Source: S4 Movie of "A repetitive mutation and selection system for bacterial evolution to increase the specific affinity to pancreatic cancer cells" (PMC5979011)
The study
The author mutates E. coli and B. subtilis with UV, repeatedly selects them against binding to immortalized normal human pancreatic duct cells (HPDE) and for binding to the pancreatic cancer line Mia PaCa-2, and then compares the bacteria's adhesion to the two cell types.

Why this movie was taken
B. subtilis is motile, so live movies were made to see how bacteria and cells interact before any washing or fixation. This one shows the unselected parent, wild-type B. subtilis strain 168C, added to cultured Mia PaCa-2 cells; companion movies show the other combinations of bacteria (wild type or selected) and cells (HPDE or Mia PaCa-2). It is a single-panel, transmitted-light (DIC) movie with no fluorescence shown. It was recorded for 4 min and plays at 12x speed; with 120 frames that is about 2 s per frame. No clock or scale bar is visible in the first and last frames.

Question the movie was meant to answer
How do wild-type bacteria behave around the cancer cells, and do they attach to them, where, how often and for how long?

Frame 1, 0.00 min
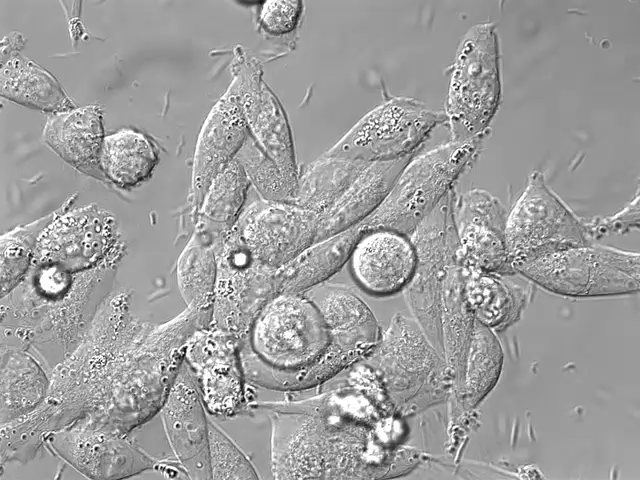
Two living partners share this dish: Mia PaCa-2 pancreatic carcinoma cells and wild-type *B. subtilis*, a rod that swims by rotating a bundle of flagella. In other work, Mia PaCa-2 grows as a mixture of spread, spindle-shaped and rounded, loosely held cells, and that mixture is present here. Elongated cells overlap in a loose clump and extend tapered processes, while smooth spheres sit among them, either preparing to divide or weakly attached; one frame cannot say which. Many cells carry small refractile granules, probably lipid droplets or vesicles, and a few rough, very refractile bodies are probably dying cells or their remains. One round cell nestles against a crescent-shaped neighbour, which could be engulfment or simple overlap.

The bacteria are the thin rods scattered through the medium, some blurred because they lie at other depths. Several lie at cell margins, notably beside the tip of the upper spindle-shaped pair, near a rounded cell above it, and by a thin process at the lower right.

Contact would require a swimmer to collide with a cell, then hold on by surface chemistry strong enough to resist flagellar thrust and Brownian jostling. A still image cannot separate attached rods from passing ones; the movie tests whether this unselected parent stays, where, and for how long.

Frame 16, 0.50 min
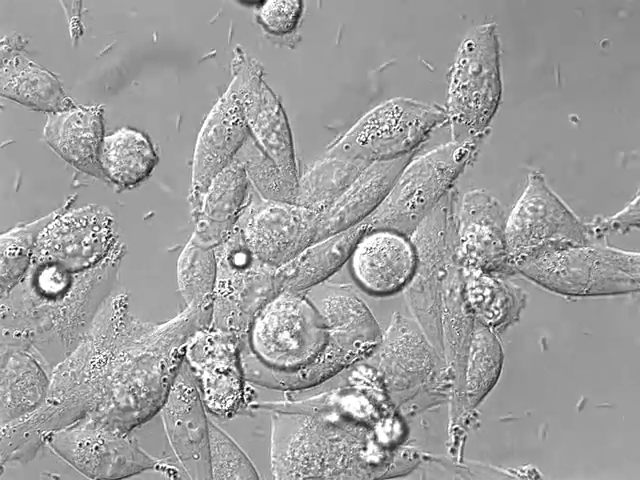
Wild-type *B. subtilis* is already splitting into many passing swimmers and a few held rods. Of the group beside the tip of the upper spindle-shaped pair only one rod remains after 2 seconds, and the rods under the rounded cell above it and on top of the granule-filled oval cell are gone just as fast. Free rods rearrange completely between frames and point in many directions, which fits swimming better than a current. In other work *B. subtilis* swims at roughly 15 to 25 µm/s [PMC9069135], too fast to follow at this sampling.

The remaining rod at the spindle tip stays in every frame, turning through all angles about a point roughly one body length from the tip. Two more rods do the same on bare substrate, one near the left granule-rich cell and one at lower right, and a kinked pair lands above the triangular cell at about 0.45 min. They are probably tethered by a flagellum or one pole; in other work, flagellum-tethered bacteria turn on glass as their motors rotate [PMC10381017]. Tethering therefore does not require a cancer cell.

A rod-like body lying along the tail of the lower-right elongated cell also stays, and could be an attached bacterium or a cell process. Mia PaCa-2 cells show no clear response.

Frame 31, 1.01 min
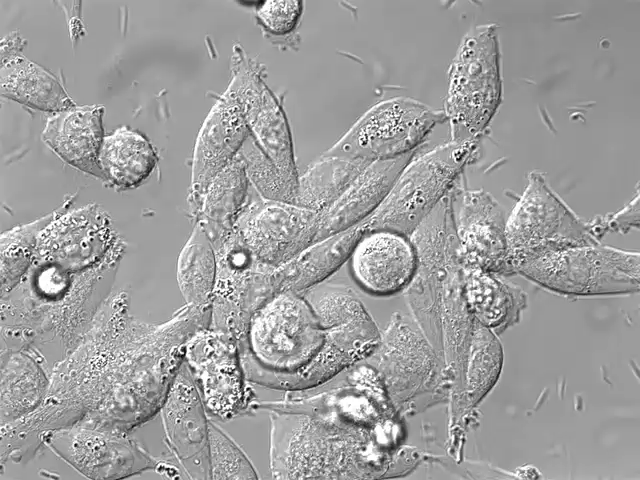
Wild-type *B. subtilis* keeps a few rods tethered while most pass by. The rod near the upper spindle pair's tip and the two lone rods on bare substrate turn in place throughout, and the kinked pair that landed above the triangular cell has not left. A held rod keeps its position and changes only its angle, whereas a swimmer is usually gone in the next frame or two.

Contacts with cells are fewer. A rod meets the notch between the small oval cell and the spread cell at about 0.97 min and still reaches into it at 1.01 min, and another stands off the triangular cell's flank from about 0.91 min. One rod lies at the spindle pair's left flank. The blurred body over the top of the oval cell around 0.5 to 0.7 min drifts slowly across onto its neighbour, so it probably floats above the cells and is not a clear contact that ended.

The rod-like body along the lower-right cell's tail has not moved. The knob ending the thin process there is granular, more like a process tip or debris than a bacterium.

The border between the round cell and its crescent-shaped neighbour has begun to shift away from the neighbour's nuclear lobe, while the round cell's refractile contents rearrange. The other Mia PaCa-2 cells hold their shape.

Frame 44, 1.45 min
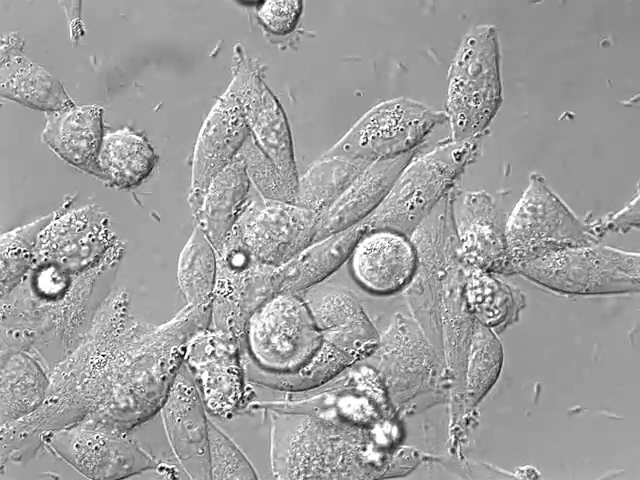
Wild-type *B. subtilis* now holds on at a cancer-cell margin for longer than a bump. The rod in the notch between the small oval cell and the spread cell appears to stay from about 0.97 min to the end of this interval: its outer end swings, points out of the plane around 1.31 min and lies along the margin again at 1.45 min, while its inner end keeps meeting the same spot. A second rod joins it on the oval cell's flank. Replacement within 2 seconds cannot be excluded, but a fixed pivot favours one tethered rod. A straight rod-like body also appears abruptly in the cleft on the oval cell's other side at about 1.34 min, probably a bacterium wedged between cells.

The kinked pair above the triangular cell stops turning and holds one posture from about 1.11 min, probably because both cells now touch the substrate or their motors stall. Another rod lands on bare substrate at lower right at about 1.41 min. Swimmers still visit and leave the spindle pair's right flank, and the rod on the triangular cell has gone.

At the lower right, the body along the elongated cell's tail starts to swing free at one end from about 1.38 min, which makes a bacterium held by one pole more likely. The border between the round cell and its neighbour keeps shifting slowly, without engulfment.

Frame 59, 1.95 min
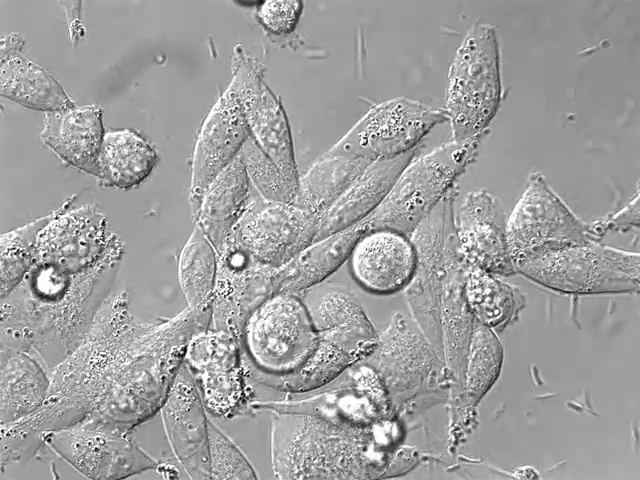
A wild-type *B. subtilis* pair attaches to a Mia PaCa-2 cell and stays. At 1.65 min a long, slightly kinked rod, probably two undivided cells, appears end-on at the underside of the elongated cell below the triangular one, on a small bump that was already there. Through 1.95 min its near end keeps that spot while its body points in a new direction almost every frame, once nearly out of the plane. A fixed contact with a swinging body is what a polar or flagellar tether would produce; successive visitors would not keep choosing one point and one kinked shape.

The notch between the small oval cell and the spread cell shows the same behaviour: a rod pivots there until at least 1.92 min, close to one minute in all, and is out of sight at 1.95 min. The straight body in the cleft beside the oval cell has not moved, and the one on the lower-right cell's tail keeps swinging about its attached end. The rod by the spindle tip and those on bare substrate also remain, so holding is not confined to cancer cells.

A short body standing on the thin process beneath the round cell never moves and is probably a side projection. The border between the round cell and its neighbour keeps shifting slowly; other Mia PaCa-2 cells hold their shape.

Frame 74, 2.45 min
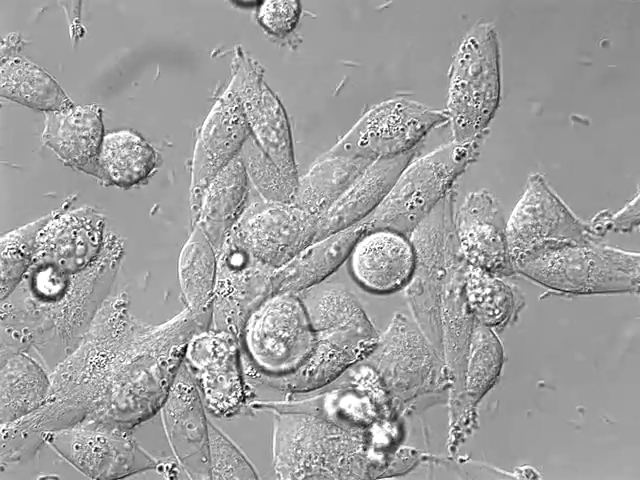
The wild-type *B. subtilis* pair beneath the elongated cell stays attached, now for about 48 seconds. It keeps the same contact point but alternates between standing off the membrane and folding down along it: it lies flat with its kink visible at 2.15 to 2.18 min, stands out at 2.42 min and lies flat again at 2.45 min. The single near-parallel rod at the end is thus most simply this pair in another posture. Its swinging probably comes from its own flagella or from Brownian motion about a flexible tether.

Other contacts end. The notch below the small oval cell is empty from about 2.08 until a rod touches its flank near 2.42 min, and the straight body in the cleft beside that cell has gone by 2.12 min, after some 45 seconds. A rod on the thin process beneath the round cell at 2.02 min is gone by 2.08 min, while the short fixed projection there remains.

The rod by the spindle tip and four bodies on bare substrate keep turning in place. The number of free rods in focus varies from frame to frame without a lasting fall, so there is no sign that swimmers are being used up by adhesion. The body on the lower-right cell's tail remains attached at one end.

The border between the round cell and its neighbour shifts more slowly now.

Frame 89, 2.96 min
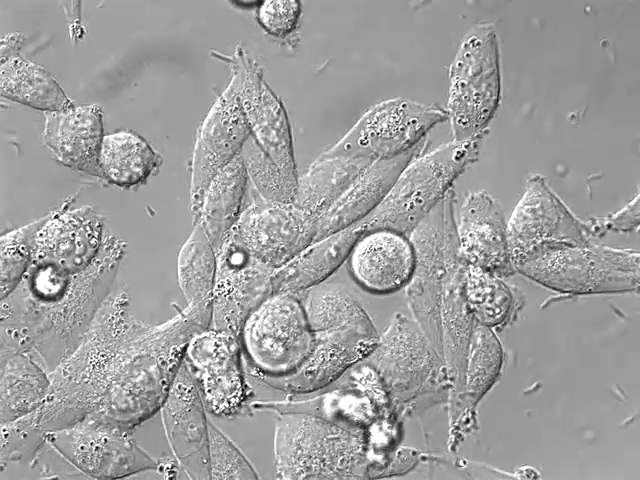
Two wild-type *B. subtilis* attachments to cancer-cell margins now run side by side. The kinked pair beneath the elongated cell keeps its contact point, swinging between lying along the margin and standing off it, and has been there for about 80 seconds by 2.96 min. At 2.52 min another rod plants one end on the upper edge of the spread cell, just below the notch used earlier, and remains there through 2.96 min with its free end pointing outward and wagging only within a limited arc. That narrow arc suggests the pole itself is held or the body is pressed against the edge, in contrast to the freely turning rods.

Brief visits continue around them: a rod touches the small oval cell's side at about 2.79 min and is gone within a few seconds.

On bare substrate, one long-held rod at lower right lets go after about 2.62 min, while its neighbour and the kinked pair above the triangular cell stay. Holding there is reversible too. The rod by the spindle tip points at the tip from about 2.92 min. The body on the lower-right cell's tail often looks shortened or ring-like, as a rod would when seen end-on, and is still attached.

The short body on the thin process remains fixed, probably a projection. Mia PaCa-2 cells keep their outlines apart from the slow shift at the round cell's border.

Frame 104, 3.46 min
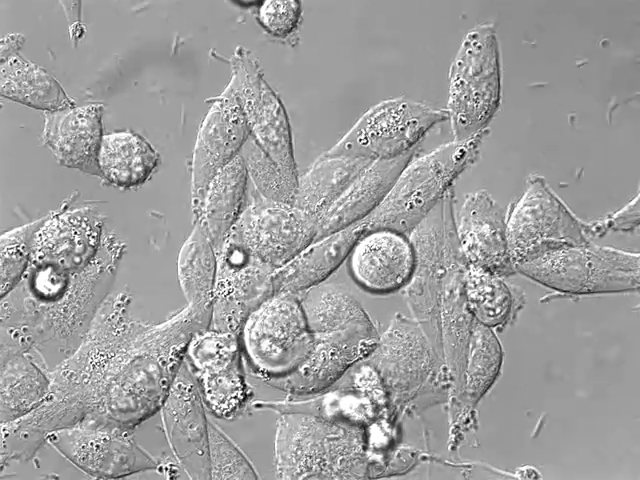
A wild-type *B. subtilis* rod lets go of a cancer cell after a long hold. The rod planted on the upper edge of the spread cell stays at the same spot until 3.43 min and has left that posture by 3.46 min, so it was held for about 55 seconds since 2.52 min. Its steady base and small wag make one bacterium far more likely than a series of visitors. Flagellar thrust may have broken a weak bond, but the movie does not show how it detached.

The kinked pair beneath the elongated cell is still on its contact point at 3.46 min, nearly two minutes after arriving, and is lying along the margin. Just above the spread cell, two rods touching the oval cell's side at 3.03 min have left by 3.13 min, so brief touches and minute-long holds occur almost next to each other.

The rod beside the spindle pair's tip keeps one direction, its end against the tip, until about 3.06 min, then turns again. It touches the cell but pivots away from it, so it is probably tethered to the substrate. One substrate-held rod at lower right leaves by 3.43 min after about two minutes.

The border between the round cell and its neighbour has almost stopped moving, engulfment does not advance, and the other Mia PaCa-2 cells hold their shape.

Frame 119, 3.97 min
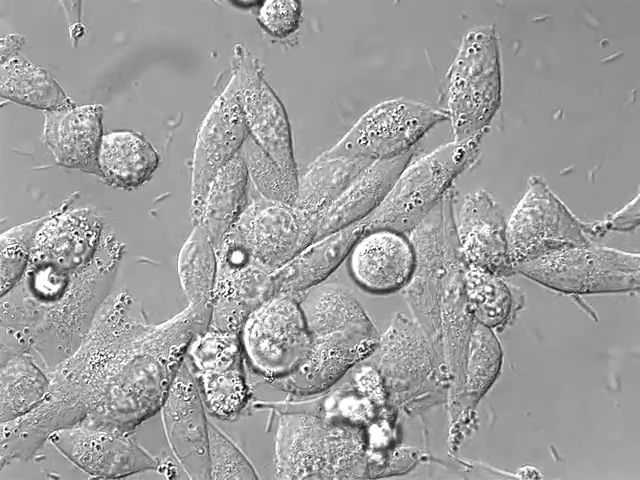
Wild-type *B. subtilis* ends with a few rods still held and many passing by. The kinked pair beneath the elongated cell keeps its contact point throughout this interval, swinging between lying along the margin and standing straight off it, and is angled away at 3.97 min, some 2.3 minutes after it arrived. Its repeated changes of direction are therefore pivoting, and this is the longest clear attachment to a Mia PaCa-2 cell whose start is seen.

The rod beside the spindle tip turns in place all through, touching the tip only in some orientations; at 3.97 min it looks like a small spot because it points out of the plane. The lone rod on bare substrate at left is still there, whereas the kinked pair above the triangular cell leaves after about 3.56 min, having stayed about three minutes. The body on the lower-right cell's tail also remains attached.

Short visits continue. A rod hangs beneath the thin process at 3.63 min, is absent from 3.70 to 3.90 min, and one is there again at 3.97 min, repeat occupancy without retention.

No bacterial layer builds up. The round cell's border has shifted by about a fifth of its diameter since the start, mostly in the first two minutes, without engulfment. Other Mia PaCa-2 outlines hold.

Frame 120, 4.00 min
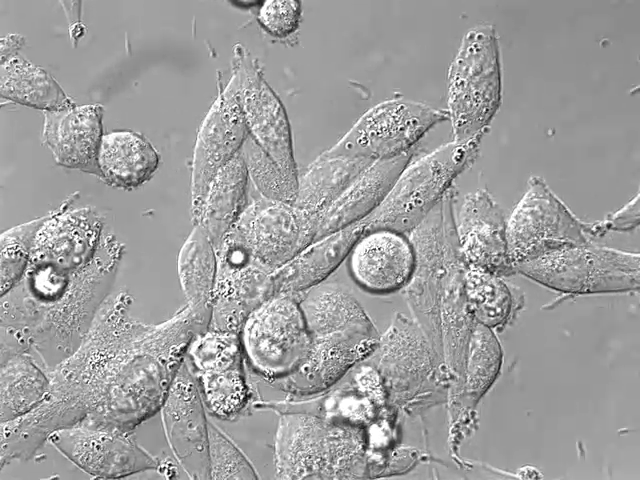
The last two seconds show one more swing of the wild-type *B. subtilis* pair tethered to a Mia PaCa-2 membrane. Under the elongated cell below the triangular one, the pair angled away to one side at 3.97 min leans to the opposite side at 4.00 min, with its near end on the same point of the margin. This pivot has been occupied continuously since 1.65 min, about 2.3 minutes, by a long body of similar kinked shape, so a single pair held by a pole or flagellum explains it better than a replacement. It has not been released when the movie ends.

Elsewhere most free rods have changed position, the rod beneath the thin process has gone, and a new rod stands at the spindle pair's left flank. The tethered rod near the spindle tip has tilted to another angle and the one on bare substrate at left has barely shifted its centre. The cancer cells are unchanged. Loose, sometimes long holding coexists with frequent collisions, and it occurs on the substrate as well as on cells, without a bacterial layer forming.

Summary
Wild-type *B. subtilis* behaves as two groups. Most rods swim past and are gone within a frame or two, while a few are held at fixed points and swing about them, probably tethered by a flagellum or one pole. On Mia PaCa-2 cells, a kinked pair attaches beneath the elongated cell at 1.65 min and pivots there until the end, a rod pivots in the notch below the small oval cell from about 0.97 to 1.92 min, and another is planted on the spread cell's edge from 2.52 to 3.43 min. A rod-like body on the lower-right cell's tail, probably a bacterium, stays for the whole movie and swings free at one end from 1.38 min. Rods also turn in place on bare substrate: one throughout, others from 0.00 to 2.62, 0.45 to 3.56 and 1.41 to 3.40 min. A rod beside the upper spindle tip turns throughout, about one body length from it. No bacterial layer forms, and the number of free rods shows no clear lasting fall. Most cancer cells keep their outlines, but the border between the round cell and its crescent-shaped neighbour shifts by about a fifth of the round cell's diameter, mostly in the first two minutes.

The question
Wild-type bacteria do attach to the cancer cells, but few do so. Most contacts at free margins and tips last seconds, such as the rods at the oval cell's side at 3.03 min, gone by 3.13 min. At least two cell-margin sites hold a rod for about a minute and one for at least 2.3 minutes; holds are reversible, as the release at about 3.46 min shows. Attachment is by one end, at exposed edges and a notch between cells. Because several rods are held equally long on bare substrate, the movie does not show that they prefer the cancer cell surface. Contacts over cell bodies are hard to see, so these counts are minimum values. In the companion movie of wild type on HPDE cells, the few places sampled showed mainly passing rods, whereas the selected strain on Mia PaCa-2 showed many rods staying at cell margins and on the substrate; single fields differing in density and culture cannot prove a preference.

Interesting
1. The pair beneath the elongated cell keeps one contact point, at a small bump on the membrane, for 2.3 minutes while its body swings. That it is held is clear, assuming no swap between frames; whether by pole or flagellum is not. High-speed imaging with labelled flagella, plus flagellum-less and paralysed-flagella mutants, would test it.

2. Rods tether to bare substrate as well as to cells, and the rod by the spindle tip looks cell-attached only when it points at the tip. This suggests a general stickiness of flagella or poles to the coated surface, without excluding cell-specific adhesion. Counting holds per length of cell edge and per area of cell-free substrate, on different coatings, would separate these.

3. The round cell's border moves and its contents rearrange within four minutes, while most neighbours barely move. Crescent-shaped hosts around round cells are known from entosis in other work [PMC7563411], but here engulfment does not advance, and one cell shifting over or out of another fits as well. Membrane labels, three-dimensional imaging over hours and bacteria-free controls would show whether it is enclosed and whether bacteria matter.

